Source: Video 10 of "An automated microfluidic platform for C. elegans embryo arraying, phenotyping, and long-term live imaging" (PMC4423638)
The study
The authors built a microfluidic chip that cultures C. elegans worms, catches their naturally laid eggs one by one in small incubators, and films the embryos until hatching. They use it to study embryo development, mitochondria and the mitochondrial unfolded protein response (UPRmt, a stress response).

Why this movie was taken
It compares a UPRmt reporter in two strains. Left: hsp-6::gfp, otherwise unstressed. Right: Prab-3::cco-1HP;hsp-6::gfp, in which the mitochondrial gene cco-1 is knocked down only in neurons. Green is GFP driven by the regulatory DNA of the mitochondrial chaperone gene hsp-6; more green indicates more UPRmt activity. Grey is brightfield, showing each embryo in its incubator. Single focal plane, 63x objective; fluorescence was taken every 15 min, typically at 25 °C. The printed clock runs from -210 to 0 min; elsewhere in the paper 0 is hatching, presumably also here. Scale bar 10 µm.

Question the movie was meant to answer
Does reporter expression change during embryonic development, when and where in the embryo, and does it differ between the two strains?

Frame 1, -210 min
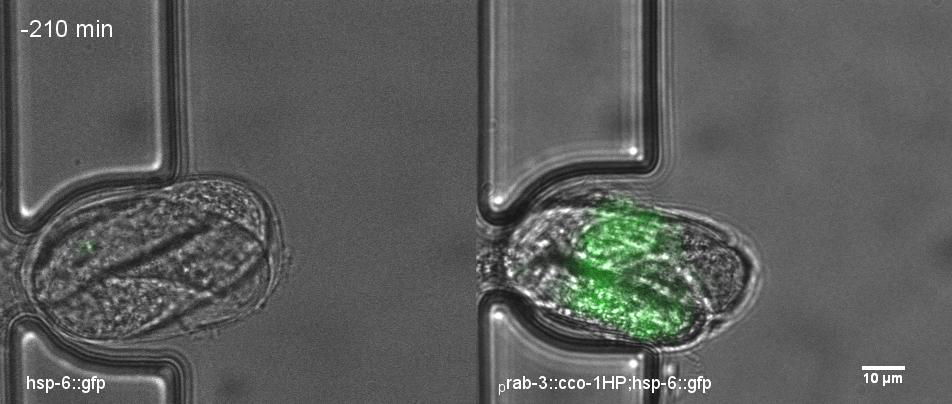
Each eggshell holds a nearly finished worm, folded back on itself, with its neurons, body-wall muscle, epidermis and gut already formed. In all these cells, mitochondria depend on chaperones such as HSP-6, the mitochondrial Hsp70, to fold imported proteins. When folding fails, the UPRmt raises transcription of hsp-6, in other work largely through the factor ATFS-1, and here GFP reports that promoter's activity. GFP must be made and mature, and it is long-lived, so the signal lags behind the promoter and accumulates. Knocking down cco-1, a subunit of respiratory complex IV, only in neurons asks whether stressed neurons can make other tissues respond; in larvae and adults, such a signal reaches the intestine.

At 210 min before presumed hatching, both embryos have elongated, as the long seams between adjacent body folds show. The unstressed embryo keeps the reporter almost off, with only one faint speck. The knockdown embryo has already switched it on strongly, but regionally: GFP fills the middle stretches of two neighbouring folds, while tissue at both ends of the egg stays dark. Such broad, granular body segments look more like intestine than neurons, though one focal plane cannot settle this. Induction therefore began before this frame.

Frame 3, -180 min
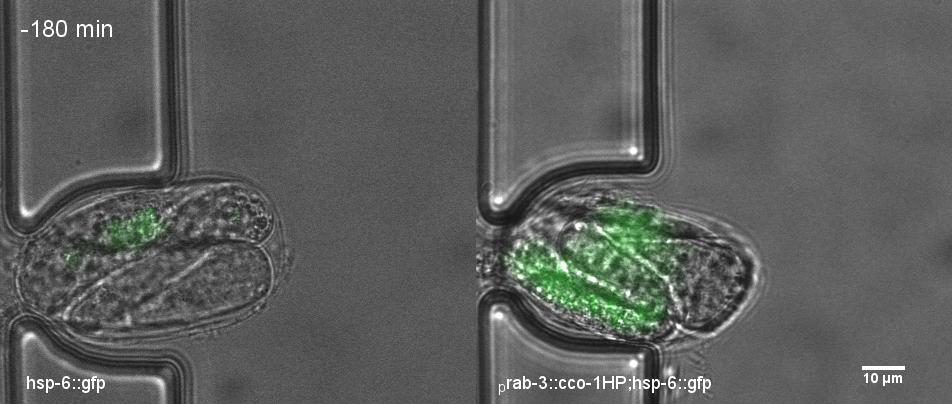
Both embryos now move by body-wall muscle contraction, changing posture between frames, so different tissue passes through the single focal plane. In the unstressed embryo, the reporter no longer looks almost off: a compact group of cells within one fold carries GFP at -195 and again at -180 min, after the body has shifted, while most of the worm stays dark. These cells may be starting to express hsp-6, as growing mitochondria need the chaperone even without imposed stress, or they may have been expressing it already and only now rolled into focus. The earlier "almost off" was therefore true only of that plane.

The knockdown embryo shows no clear overall rise, but its GFP still covers far more tissue. A long, granular stretch now reaches the egg end that was dark before, so that darkness reflected posture; tissue at the opposite end remains dark. This continuous stretch fits intestine better than scattered neurons, and would fit stress signalling from neurons to gut, though the movie does not show the signal itself.

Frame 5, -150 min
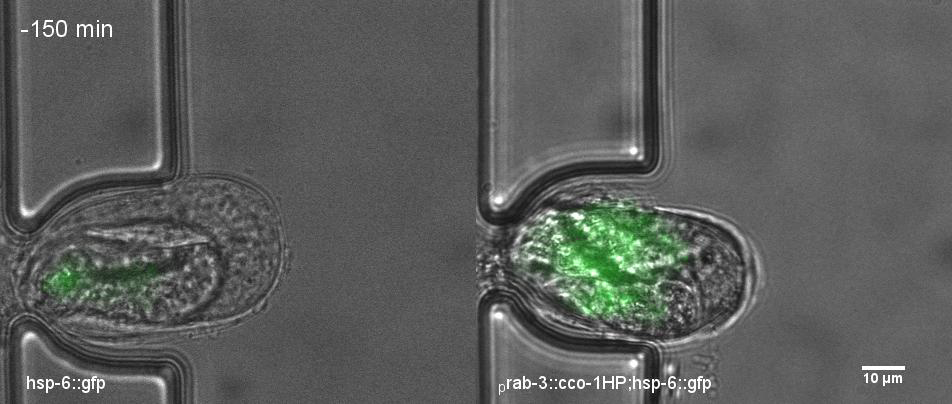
Both worms keep turning inside their eggshells by muscle contraction. In the unstressed embryo, GFP now runs along a longer stretch of one fold and is strongest at one end of it, where at -165 min it marked only a shorter, fainter patch. Seeing GFP in every frame since -195 min despite these turns supports real regional hsp-6 expression, probably in granule-rich gut cells. The longer stretch could mean that GFP is accumulating, or that more of the gut lies in the focal plane.

In the knockdown embryo, the reporter still covers a little under half of the egg, the same share as at -180 min, and its summed signal is less than a fifth higher, a difference that turning alone could produce. A very bright patch at -165 min had gone by -150; long-lived GFP would not vanish that fast, so that tissue probably moved out of focus. A rounded fold without GFP still lies beside glowing ones, so the response remains regional and shows no clear spread. Both embryos may therefore use the same tissue, with the knockdown driving it harder.

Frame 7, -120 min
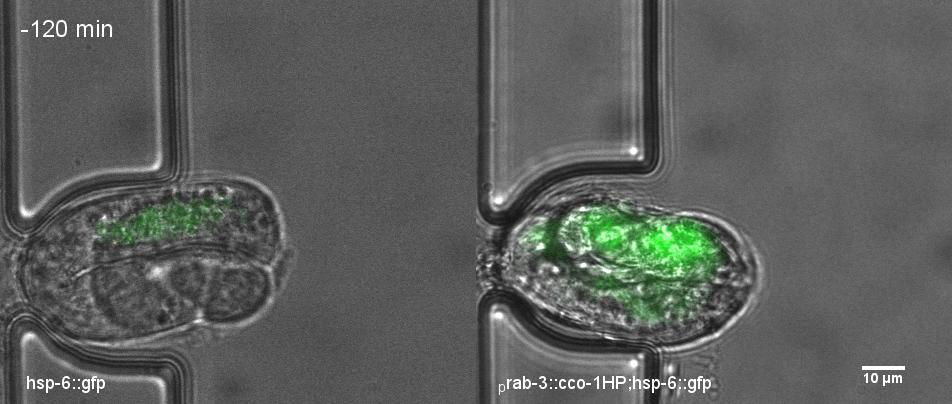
The unstressed embryo keeps hsp-6 expression modest and regional. Its reporter shrinks to two faint patches in one fold at -135 min, then fills a continuous, granular stretch of another fold, about 30 µm long, at -120. Stable GFP would not be lost and remade so quickly, so muscle-driven turning probably carried the same tissue out of focus and back; this weakens accumulation as the reason for the longer stretch at -150. The neighbouring fold now shows smooth, rounded segments without visible GFP. The largest is about as broad as the body itself, and a notch between two of them reaches the body surface, so they look like bends of the folded body rather than pharynx bulbs. Their smoothness against the granular, expressing fold still fits intestine as the source of GFP, but does not identify which end of the worm they belong to.

The knockdown embryo still drives the reporter much harder. GFP fills long stretches of two adjacent folds at -135 min; by -120 one fold holds very bright patches while the other looks dimmer, probably because it lies partly out of focus. A tapered body end at -135 is dark, so the response remains regional. The bright patches could reflect continued GFP build-up, but a similarly striking patch came and went around -165, so a steady rise is unproven.

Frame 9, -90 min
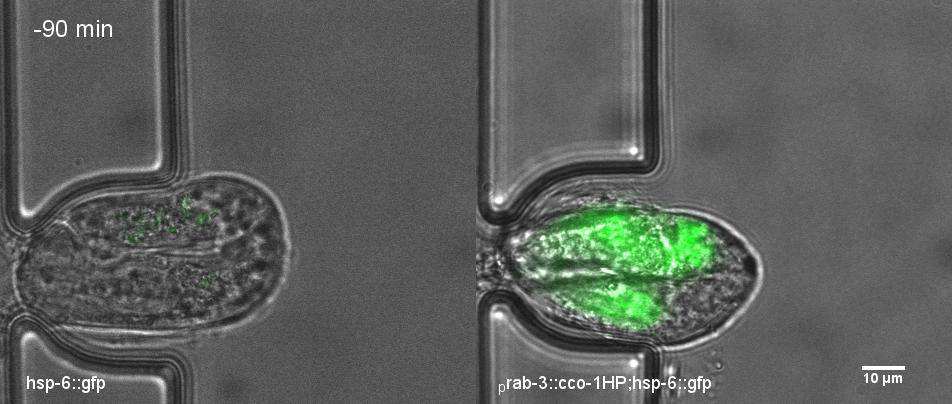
The two strains have moved further apart, with the neuronal knockdown sustaining strong hsp-6 expression while the unstressed embryo shows little. In the knockdown embryo, GFP fills most of two adjacent folds at -105 min and stays very bright in both at -90 min, despite the turning between them. Strong signal in successive postures makes continued GFP accumulation more plausible than before, though one plane cannot measure the whole embryo's total. At -90 min, GFP in one fold stops abruptly beside dark, granular tissue, so the response still has a boundary, perhaps the end of the responding organ or the edge of another fold.

The unstressed embryo shows only a faint speck at -105 min, then scattered specks in two folds at -90 min. Loss of stable GFP this quickly is unlikely, so turning probably moved the expressing cells out of focus. Yet granular tissue was in view at -105 min with almost no GFP, so granularity alone is weaker evidence for gut than I suggested; alternatively, basal expression may be uneven along the gut.

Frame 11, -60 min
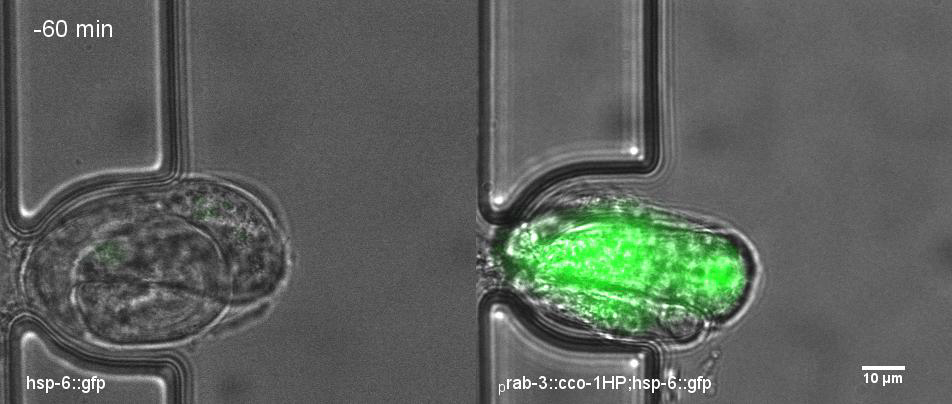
The neuronal knockdown embryo is probably still adding GFP, through continued hsp-6 transcription or maturation of GFP already made. The reporter follows the body around a tight bend at -75 min, then fills nearly all the tissue in view at -60, at the highest intensity so far. Strong signal in four successive postures favours accumulation, although folds stacked above and below the focal plane probably add blurred light. GFP continuing around the bend suggests one long organ, most simply the intestine, rather than separate groups of neurons. A small rounded body part stays dark at -60, so even this strong response does not appear to include every tissue.

The unstressed embryo shows no comparable build-up. Granular GFP clusters gather at one end of a fold at -75 min, then only faint patches remain in two folds at -60 as the worm turns. Their return after the near-absence at -105 supports persistent, low-level hsp-6 expression passing through focus, so the difference between strains is mainly one of strength.

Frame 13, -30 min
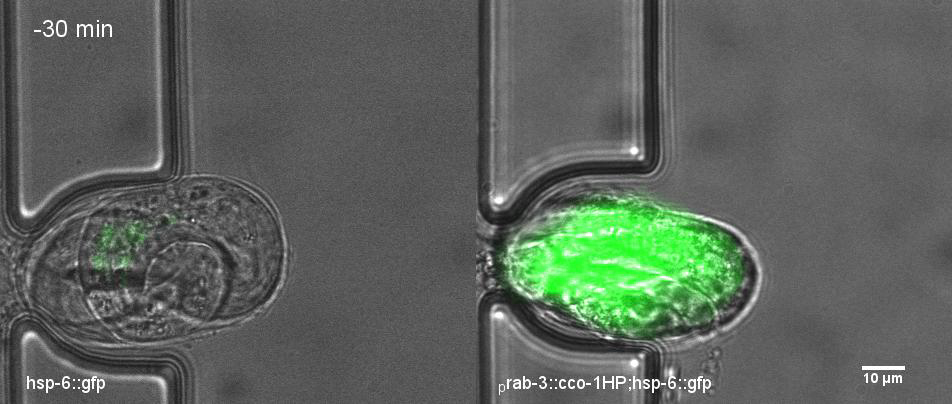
The knockdown embryo takes another clear step up and then levels off, consistent with neuronal cco-1 loss keeping hsp-6 transcription high while long-lived GFP builds up. Across both main folds the reporter brightens by about a quarter between -60 and -45 min, and by -45 it already forms nearly continuous bright stretches over some four fifths of the egg. Summed GFP is then essentially unchanged at -30, despite further turning. About a quarter of the expressing area is at the display limit at -45 and a third at -30, so this plateau could hide continued accumulation. A change of posture alone explains the high level in both frames less well, although overlapping folds still add out-of-focus light. One rounded fold remains much dimmer, with hazy GFP that could be weak expression or blur from its neighbours. The response therefore still looks uneven, but its tissue limits are harder to judge than at -60.

The unstressed embryo keeps its low, regional expression: a compact granular cluster at -45 min, then a somewhat larger patch in one fold at -30, no more extensive than at -120. It shows no late surge as presumed hatching approaches; both worms remain inside their eggshells.

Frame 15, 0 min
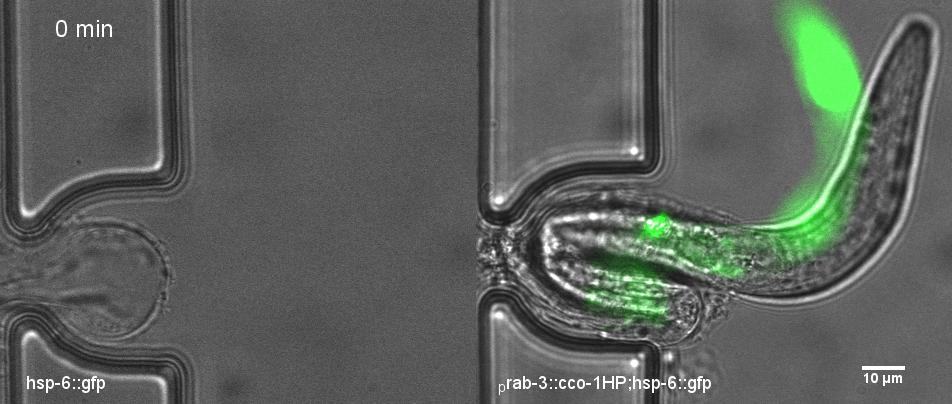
Both embryos reach hatching, which confirms that the clock's zero marks it. By 0 min the unstressed worm has left a shrunken, apparently empty eggshell, while the knockdown larva has pushed part of its body out and still lies folded at the trap. Muscle contraction probably drives escape through a shell that, in other work, is weakened beforehand. If the clips were aligned to hatching, their synchrony says nothing about developmental rate.

At -15 min the unstressed embryo carried weak, granular GFP along nearly a whole fold, almost 50 µm, its longest stretch yet. This fits gut lying lengthwise in focus, and the summed signal was no higher than at -120, so it gives no evidence of a late rise.

The knockdown embryo reached its highest signal at -15, about a fifth above -30 even with a third of its expressing area at the display limit. Its patchier GFP at 0 probably reflects unfolding and defocus, since GFP is long-lived; stacked folds may therefore have inflated the earlier near-complete filling. A small, very bright spot marks the folded body, but the largest bright area lies beside the larva, presumably because it moved between the brightfield and GFP exposures, so tissue cannot be assigned reliably. Strong expression nevertheless persists through hatching.

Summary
HSP-6 is a chaperone that helps proteins fold in mitochondria. When folding fails, the UPRmt raises hsp-6 transcription, and GFP, which is stable and slow to appear, reports this with a delay. Both embryos were already elongated and folded at -210 min. The neuronal cco-1 knockdown embryo was by then expressing the reporter along parts of two folds, over a little under half of the egg. It did not clearly spread until about -105, then brightened through successive postures, covered nearly four fifths of the egg by -60, levelled off near the display limit at -45 and -30, and peaked at -15. The unstressed embryo kept weak, granular, regional GFP that came and went from -195 to -15 as muscle contractions turned the worm through the single focal plane. At 0 min it had left its eggshell, while the knockdown larva was emerging with strong GFP. Long, continuous expression along folds and around a bend fits intestine, and neuronal mitochondrial stress activates the intestinal UPRmt in other work (PMC5835775), so stressed neurons may have induced a response in the gut, although the signal itself was never seen.

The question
The movie answers the question partly. It clearly shows a strain difference: knockdown GFP exceeds unstressed GFP in every frame from -210 to -15 min, at least about eightfold if both are displayed on the same scale. Knockdown GFP also clearly rises. Its summed in-focus signal changed less than 1.5-fold until -120, doubled by -105 to -90 and reached about fivefold by -15, probably an underestimate of the displayed signal because a third of the expressing area was then at the display limit. Turning alone is an unlikely cause: in the paper's gut-marker embryo, the summed signal varied only by about a tenth during comparable turning. Stacked folds and a subtracted background still prevent converting this into reporter amount. The unstressed embryo shows no sustained increase; its swings, such as -120 against -105, mostly fit turning. Other hsp-6::gfp embryos filmed on a chip brightened progressively during development (PMC6917781), so a small rise could be missed here. Expression is regional, probably intestinal, but no tissue marker confirms this, and the late filling could include other tissues. Induction onset precedes -210. The movie shows one embryo per strain, so variation between individuals is unknown.

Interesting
First, the knockdown response is on before feeding begins, apparently beyond neurons. Neurons may signal to gut in the embryo, but silencing RNA can leave neurons and act in intestine (PMC6821342), and mothers stressed with doxycycline laid embryos with raised hsp-6::gfp (PMC6917781). The early expression is certain, its cause is not. Test with sid-1 mutants, which block RNA import, with mutants blocking neuronal secretion, and with crosses that separate maternal from embryonic effects.

Second, the unstressed embryo repeatedly shows local basal GFP (-150, -120, -15). Growing gut may need more chaperone; ATFS-1 supports mitochondrial expansion during normal development (PMC7817664). I am fairly sure of the expression, unsure of the tissue. Test with a gut marker, fast z-stacks and atfs-1 mutants.

Third, knockdown GFP is uneven: very bright patches recur, and at 0 min a bright spot and lengthwise streaks lie within the body, with an intense area beside the emerging larva. Particular gut cells may respond more strongly, but movement and focus could explain much of this. My confidence is low. Test in immobilized newly hatched larvae with gut and muscle nuclear markers.

